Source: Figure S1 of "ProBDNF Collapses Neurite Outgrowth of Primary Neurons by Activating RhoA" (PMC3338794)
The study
The authors treat cultured rodent dorsal root ganglion (DRG, sensory) and cortical neurons with proBDNF, the precursor of brain-derived neurotrophic factor (BDNF), and test what it does to neurites and growth cones, and which receptor and signals are involved.

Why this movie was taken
It is the live recording of cultured DRG neurons given proBDNF (30 ng/ml; recombinant, with its cleavage site mutated). A companion movie shows mature BDNF (50 ng/ml). The cultures appear to be from adult Sprague-Dawley rats. Imaging is phase contrast on an inverted microscope, with no fluorescent marker, in a single panel. The methods give one image every 30 s for 30 min, but the file has 72 frames, so the exact interval and total time of this movie are unsure. When proBDNF was added relative to the first frame is not stated. No clock or scale bar is seen in the first and last frames.

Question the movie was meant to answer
Does neurite length change in DRG neurons exposed to proBDNF, and if so, how and when?

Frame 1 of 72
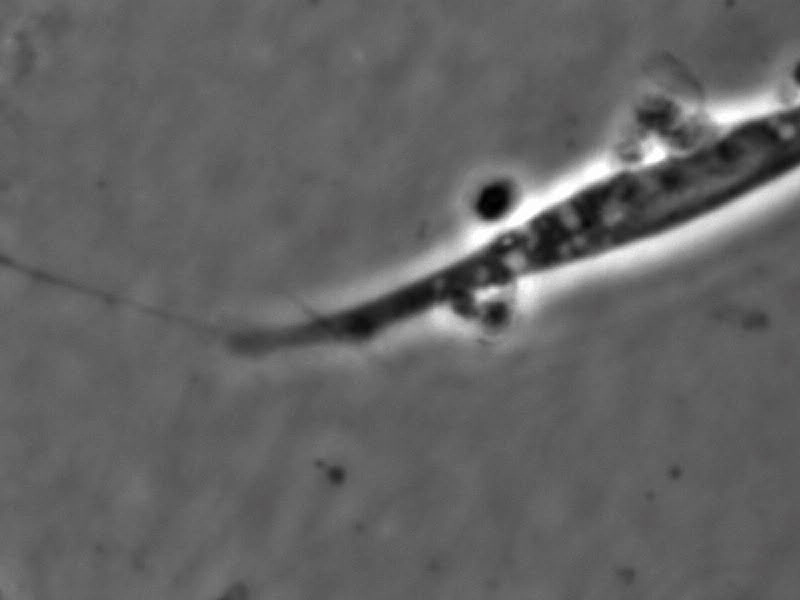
The cell is presented as a cultured sensory (DRG) neuron, and its neurite length reflects a balance. Microtubules support the shaft and actin drives advance at the tip, while actomyosin tension pulls back against adhesion to the substrate. In other neurons, mature BDNF generally favours growth through TrkB, whereas proBDNF binds p75NTR, often with sortilin, and can raise RhoA activity, which increases contractility and collapses growth cones. The cleavage-resistant proBDNF used here tests the precursor's own effect on that balance.

At this moment the cell is extended and attached. A thick, phase-dark, granular body, probably the soma or proximal process, carries pale vacuole-like inclusions and a strong halo that shows it stands tall off the substrate. It tapers to a blunt end, from which a very thin, nearly straight, faintly beaded fibre runs out of view, suggesting it is under tension. The fibre may be the distal neurite or a retraction fibre left by earlier withdrawal. No spread, fan-shaped growth cone is visible at the blunt end, and any true tip of the fibre lies outside the field. Phase contrast cannot prove identity, and a spindle-shaped Schwann cell could look similar. Because the time of addition is unknown, this is not necessarily an untreated baseline.

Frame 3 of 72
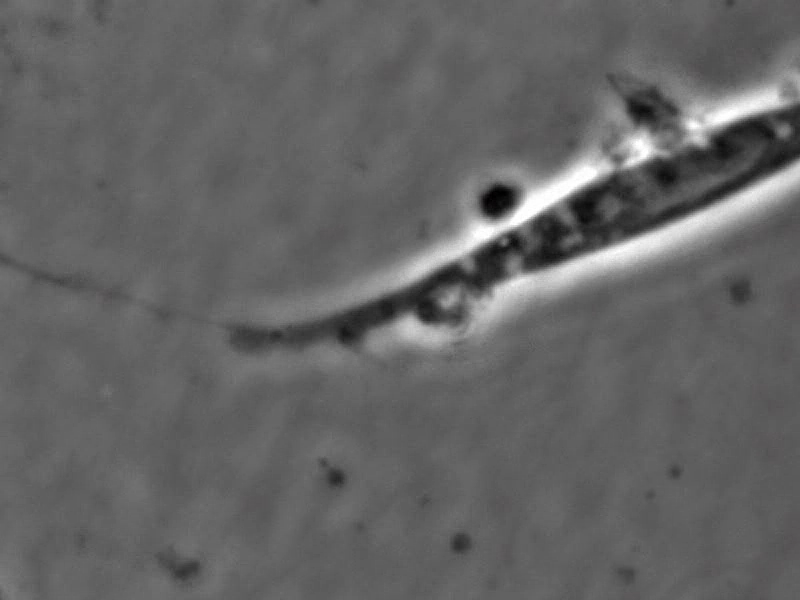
The cell keeps its length over these frames while outlines along its sides keep changing. The blunt end has not moved, and the thin fibre is still attached, so adhesion and internal support are still holding against contractile tension. On one flank the two-lobed protrusion reshapes into a more compact, curled mass, and a fine filopodium-like spike near the tip is gone after the first frame. Changes this quick at the membrane could reflect actin assembly and turnover. On the opposite flank a separate-looking clump changes from a lobed to a pointed, veil-like outline. That could be a ruffle, but a loosely attached clump of material turning on the surface would look the same.

Inside, the dark swelling near the tip shifts slightly and small granules become visible in the blunt end, consistent with organelle movement but also with a small focus change. The pale vacuoles persist; they could be macropinosomes, which is a guess. With an uncertain interval and addition time, none of this can yet be attributed to proBDNF.

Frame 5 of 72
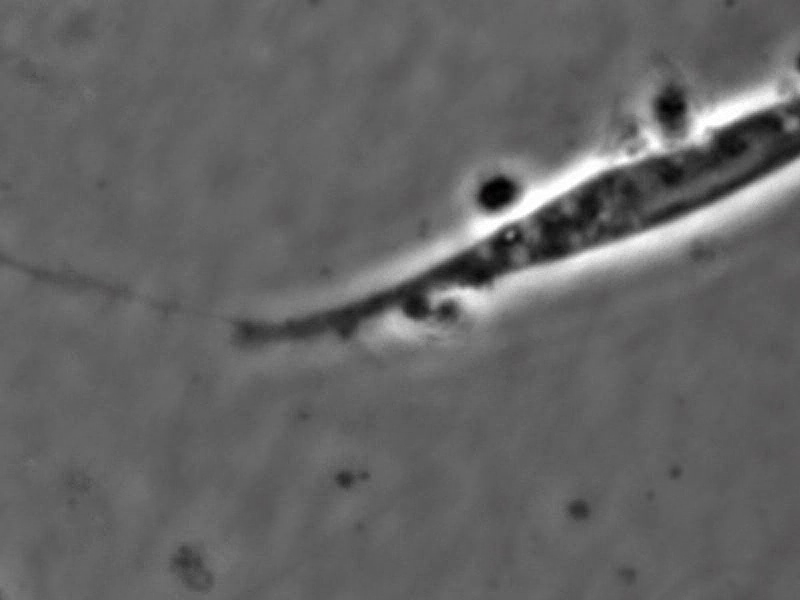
The cell is still holding its length while the outlines on both flanks keep changing. On one side the pointed veil is replaced within a single frame by a compact dark knob, leaving only a faint remnant. A sheet folding up would look like this, but so would a loosely held clump turning end-on, so it is weak evidence for actin-driven ruffling. On the other side the curled mass flattens, then reappears as two small rounded lobes, much like the two-lobed form of the first frame. That return argues for reversible change, by ruffling or bleb-like bulging, rather than progressive loss of membrane.

The blunt end has barely moved and its fibre remains attached. It looks slightly narrower, darker and more ragged, which might be an early sign of local contraction but is no larger than a focus change could cause. Inside, the pale vacuoles shift and partly lose definition while persisting. Local remodelling has therefore not yet become net shortening, and no proBDNF effect can be separated from ordinary activity.

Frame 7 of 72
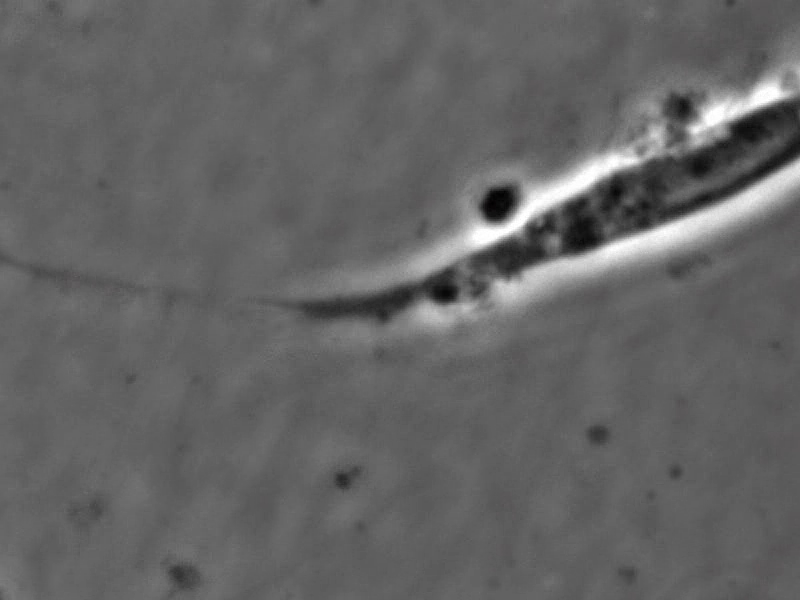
The cell has begun net shortening: its distal end pulls back toward the cell body, slowly at first and then in a larger step, while substrate debris stays in place. The blunt, ragged end becomes a smooth taper and swings into line with the fibre, as if a side attachment had released and tension had straightened the process. The ragged narrowing noted earlier now looks more like a real prelude.

The shaft takes part too. A small side bump, the flank lobes and a pale vacuole all move toward the cell body, by less than the tip does. This graded movement suggests contraction along the distal process, probably actomyosin pulling against weakened adhesion, rather than tip disassembly alone. One lobe also crumples into granular folds.

The fibre still appears connected, with a thin strand spanning the vacated stretch. That portion is therefore probably a newly drawn-out retraction fibre. p75NTR–RhoA signalling could drive this, but spontaneous withdrawal would look the same.

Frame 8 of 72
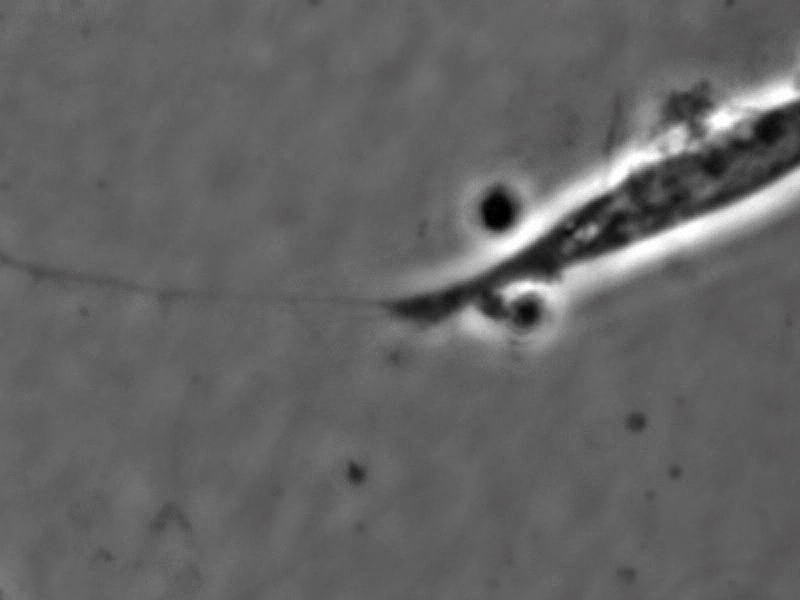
The cell's distal process keeps shortening, with a step within one frame that is nearly twice the one before, while fixed substrate marks hold their place. Its tapered tip, drawn out at frame 7, condenses into a short, dark wedge. The thin fibre stays continuous with that wedge and spans the newly vacated stretch, which supports the retraction-fibre reading: the cytoplasm withdraws while a narrow membrane tether stays anchored farther out.

The pale vacuoles also move toward the cell body, and so do dark granules farther up the shaft, but those granules move only about a seventh as far as the tip. The whole visible shaft is therefore sliding inward while its distal part is strongly compressed, as expected of actomyosin contraction there. On the lower flank a rounded, haloed globule now bulges out beside a dark lump, probably cytoplasm squeezed outward as a bleb or crumpled lobe, though a drifting particle is possible. The dark round body on the opposite flank hardly moves as the shaft slides past, so it is probably not carried by the shaft.

RhoA-driven contraction would fit, but the cause is untested here.

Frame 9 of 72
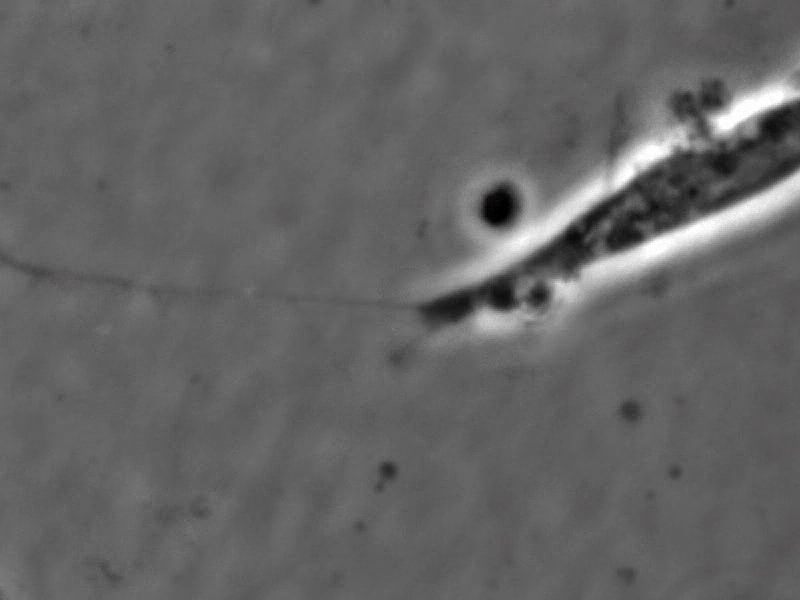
The cell's distal process continues to shorten in this frame, and its dark terminal wedge moves toward the cell body while several fixed substrate marks keep their place. The lump on the lower flank moves much less than the tip, so the terminal segment between them is compressed. Granules farther up the shaft also shift inward, by less than the tip. This again fits contraction along the distal process, probably by actomyosin, with the thin fibre still tethered to the tip across the vacated stretch.

The haloed globule now lies closer to the shaft, smaller and with much less halo. It could be a bleb being pulled back as cortical actin reforms, but other loose particles drift in this same interval, so an adhering particle remains possible. Farther up, the clump on the opposite flank opens into two lobes on a narrow stalk, either local membrane remodelling or a loosely attached clump turning. The pale vacuoles lose definition, through collapse, movement or focus.

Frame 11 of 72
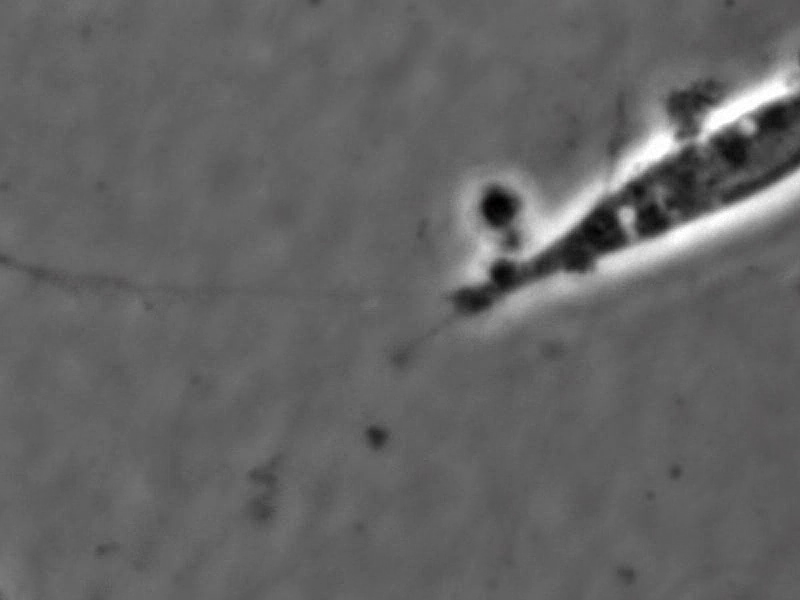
The distal process is still retracting, but the step from frame 10 to 11 is smaller than the one before. It is also thinning: the segment behind the tip narrows to a slender neck, while the wider shaft just proximal, with its lower-flank bump, shortens little. Cytoplasm is probably being squeezed toward the cell body as the cortex contracts, although a narrower adhesion could look similar.

A second fine strand now joins the tip to a spot that stays fixed on the substrate, and it lengthens as the tip recedes. This is good evidence for a retraction fibre held by a remaining adhesion. The original fibre fades next to the tip but persists farther out, so it may be thinning, detaching there or leaving focus.

Two dark lumps shift from the lower flank across the shaft to the side facing the round body, rather than following the tip. They may be surface blebs or adhering particles. Pale vacuoles reappear sharply, so the earlier blurring need not mean collapse, although new ones may have formed.

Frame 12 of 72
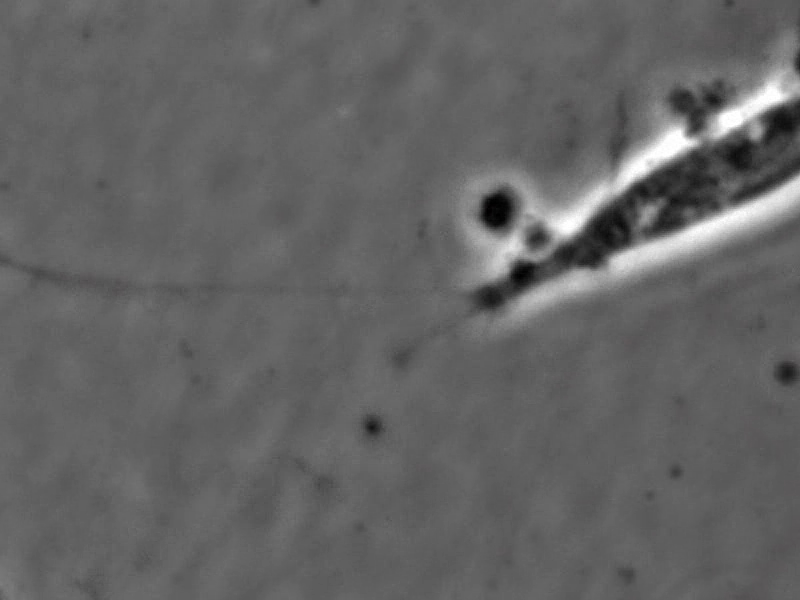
The distal process keeps retracting, but the shortening has shifted toward the cell body. The tip and the lower-flank bump now move inward by about the same distance, so the slender neck between them is carried along with little further compression. Dark granules farther up the shaft move only a little, so the stretch between bump and granules must be taking up the lost length. Actomyosin contraction there is probable, with the process sliding free of its weakened distal adhesions.

The second strand lengthens again from its fixed substrate spot, confirming a held retraction fibre. The original fibre can again be traced faintly to the tip, so its earlier fading was probably not detachment. The two dark lumps now travel inward with the shaft, which suggests they are attached to its surface, as blebs or adherent particles. The compact pale vacuole becomes an irregular streak amid rearranged granules, consistent with cytoplasm being deformed, though a focus change could contribute.

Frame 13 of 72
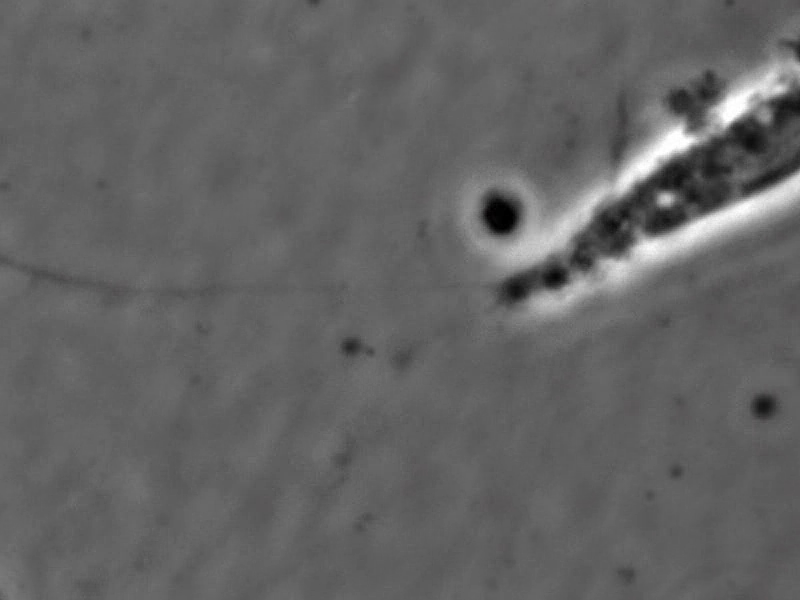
The distal process takes another clear step toward the cell body. The second strand can no longer be traced to the tip, although its substrate spot and a faint streak beside it stay exactly where they were; the strand has either let go near the tip or become too thin to resolve. The original fibre can still be followed faintly to the tip, so at least one tether seems to remain.

The tip, its dark lump and the lower-flank bump again move by similar distances, and vacuoles and dark granules throughout the visible shaft now move inward too, more than half as far as the tip. Much of this step is therefore the whole process sliding, with length being taken up nearer the cell body, probably by actomyosin contraction there. The clump on the opposite flank stays nearly put as the shaft passes, so it is not rigidly fixed to it.

The narrow segment becomes beaded and its edges scalloped, consistent with membrane crumpling as length is lost. The paler lump beside it disappears, whether resorbed, hidden or detached. The vacuole streak is compact again, so its earlier distortion was reversible or partly focus.

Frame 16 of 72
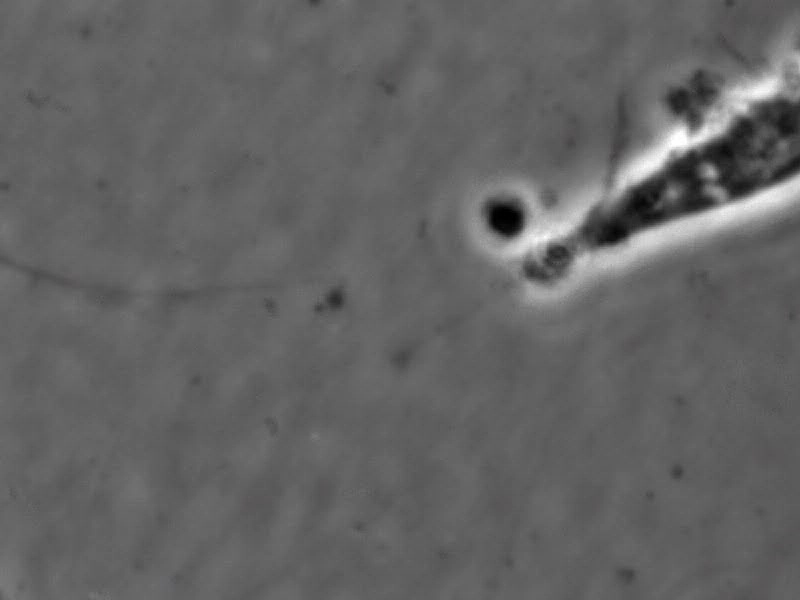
The tip withdraws again, mainly from frame 14 to 15, then slows, and the distal process reorganises. Its beaded end collapses into a pale, rounded bulb with curled internal structure, joined by a narrow neck to a newly blunted, dense shaft whose end moves little. The bulb resembles a retraction bulb, probably slack membrane and leftover cytoskeleton folding up after cytoplasm has been squeezed inward; local swelling or blebbing could look similar. Vacuoles still move toward the cell body, and the single bright one gives way to several, by fragmentation or movement into focus.

A faint strand can be traced from the fixed substrate spot to the tip region, so this retraction fibre is probably still held and had only become too thin to resolve. The original fibre is now lost near the tip and its remaining end bends slightly, suggesting detachment there. On the upper flank, a thin spike stays anchored and becomes visible closer to the shaft as that edge draws in, consistent with a lateral retraction fibre.

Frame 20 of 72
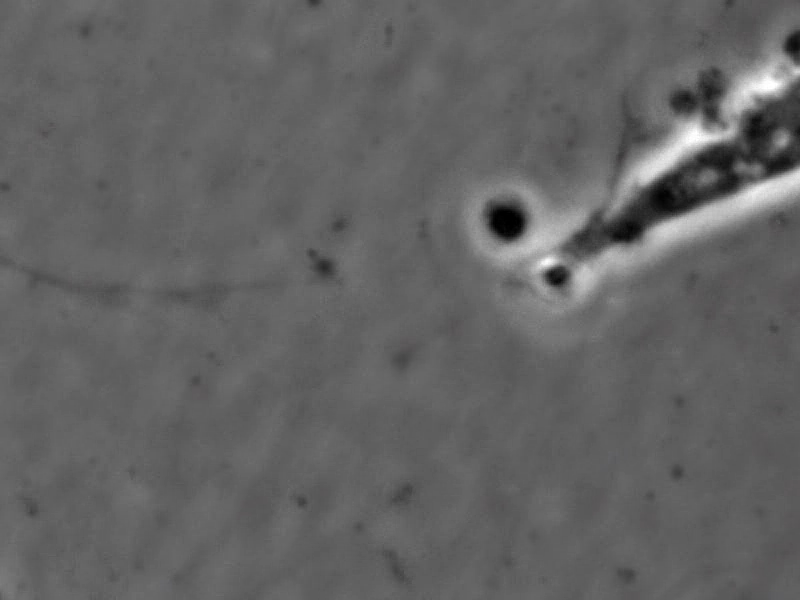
The distal process has nearly stopped shortening, and most activity is now reshaping of its terminal remnant. The dense shaft end creeps only a little, which suggests that the remaining adhesions and cytoskeleton nearly balance contraction. The pale bulb darkens and throws up a short knob, stretches into a granular finger, then within one frame gives way to a compact, ringed globule beside a thin, pale neck. The bulb has probably rounded up and lifted from the substrate as its cortex contracted, though a particle landing at the tip could look similar.

Just beyond the remnant, where the tip lay a few frames ago, a small dark streak now stays fixed, probably membrane left stuck to the substrate. The strand from the older substrate spot persists as a faint streak beside it but cannot be followed to the tip.

Farther up, the shaft slims as its upper edge draws in. The lateral spike stays anchored and gains a faint side branch toward the shaft, consistent with membrane strands left between adhesions. Vacuoles merge, reshape or move through focus.

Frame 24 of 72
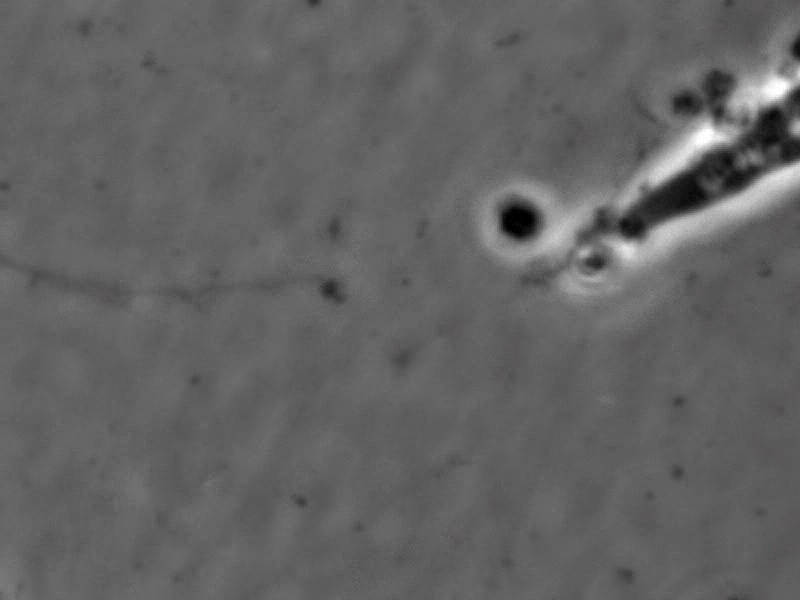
The distal process is stalled in length, but its terminal remnant is still remodelling quickly. The dense shaft end barely moves, while the pale neck darkens and resolves into a pointed strand reaching the material left on the substrate. Beside it the single globule gives way to two dark ones, which draw closer; by now there is one paler, ringed globule and the neck has thinned again. This reversal resembles bleb cycling, with membrane bulging under pressure and then being retracted by a rebuilt actin cortex, though focus shifts or loose particles could contribute. The globule is better read as a bulge on the side of the neck than as its end.

The distal shaft becomes darker, more uniform and more sharply capped, probably from compaction of its contents. The lateral spike loses its visible link to the shaft in the last frame, suggesting release or thinning. The original fibre stays in place without recoiling, so it probably retains substrate contacts, and a drifting particle comes to rest against its free end.

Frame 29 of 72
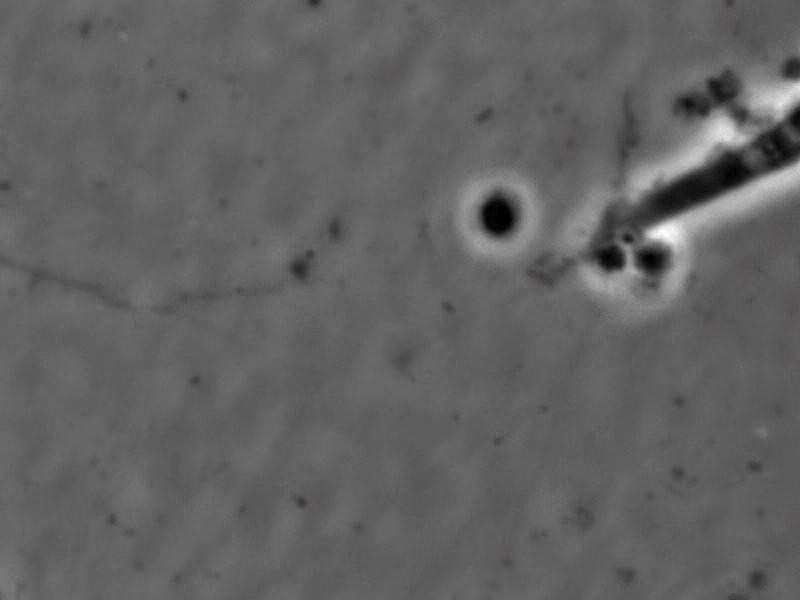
The process has hardly shortened further: its shaft end nearly holds position while the contents and tip keep rearranging. The shaft slims, and the vacuoles shift toward the cell body, leaving a longer, uniformly dark distal segment. Contraction is probably still squeezing cytoplasm inward, although vacuole collapse would also lengthen it.

At the tip, the ringed globule becomes a granular curl, then two dark globules that separate, shrink and swell again. This fits repeated blebbing, with weakened cortex bulging under pressure, although focus shifts could exaggerate it.

A fine lateral strand now runs from the tip to near the old spike's outer end and persists. It could be that spike re-laid against the tip or a new filopodium, so my earlier suggestion of release remains unsettled.

The original fibre now begins to give: its near end draws outward and bends, together with the lump at its end, which is probably the particle that settled there. This suggests slow relaxation after losing its near-end contact, though fluid drift is possible.

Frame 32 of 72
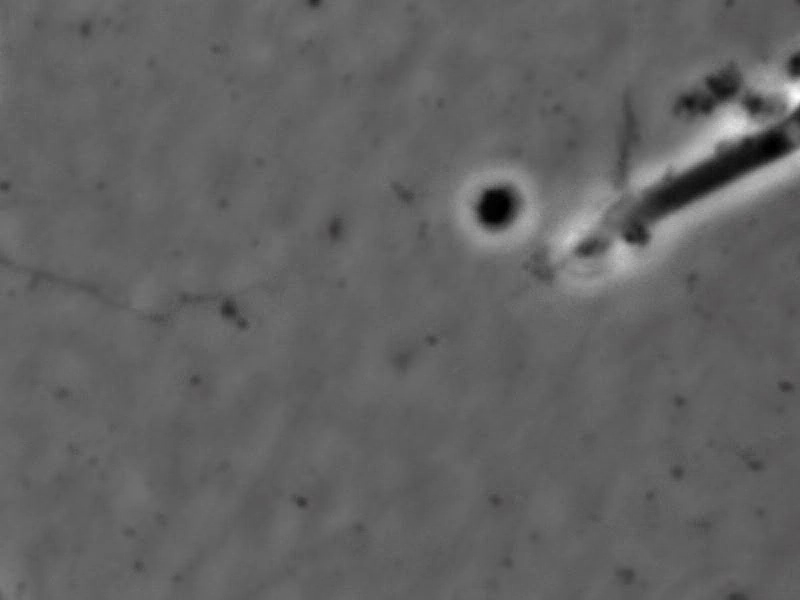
The process holds its length while its contents keep moving toward the cell body and its swollen terminal remnant empties. The shaft end barely shifts, but the vacuoles slide proximally frame by frame and the dark segment behind the tip lengthens and slims. Continuous movement of the same vacuoles favours inward transport or squeezing of cytoplasm over simple vacuole collapse, with actomyosin contraction as the probable driver.

At the tip, the two globules draw together until frame 31. By frame 32 one is a faint, elongated patch on a pale neck and the other a smaller knob beside the shaft end. Their weaker halos suggest thinner structures, consistent with blebs being retracted, although a focus shift may contribute. The lateral strand and the hooked material beyond the tip stay in place, so parts of the remnant probably remain anchored.

The lump on the original fibre moves farther outward as the fibre kinks, suggesting slack. A faint trace still extends past the lump, so it may be sliding along the fibre rather than marking its receding end, as I assumed earlier.

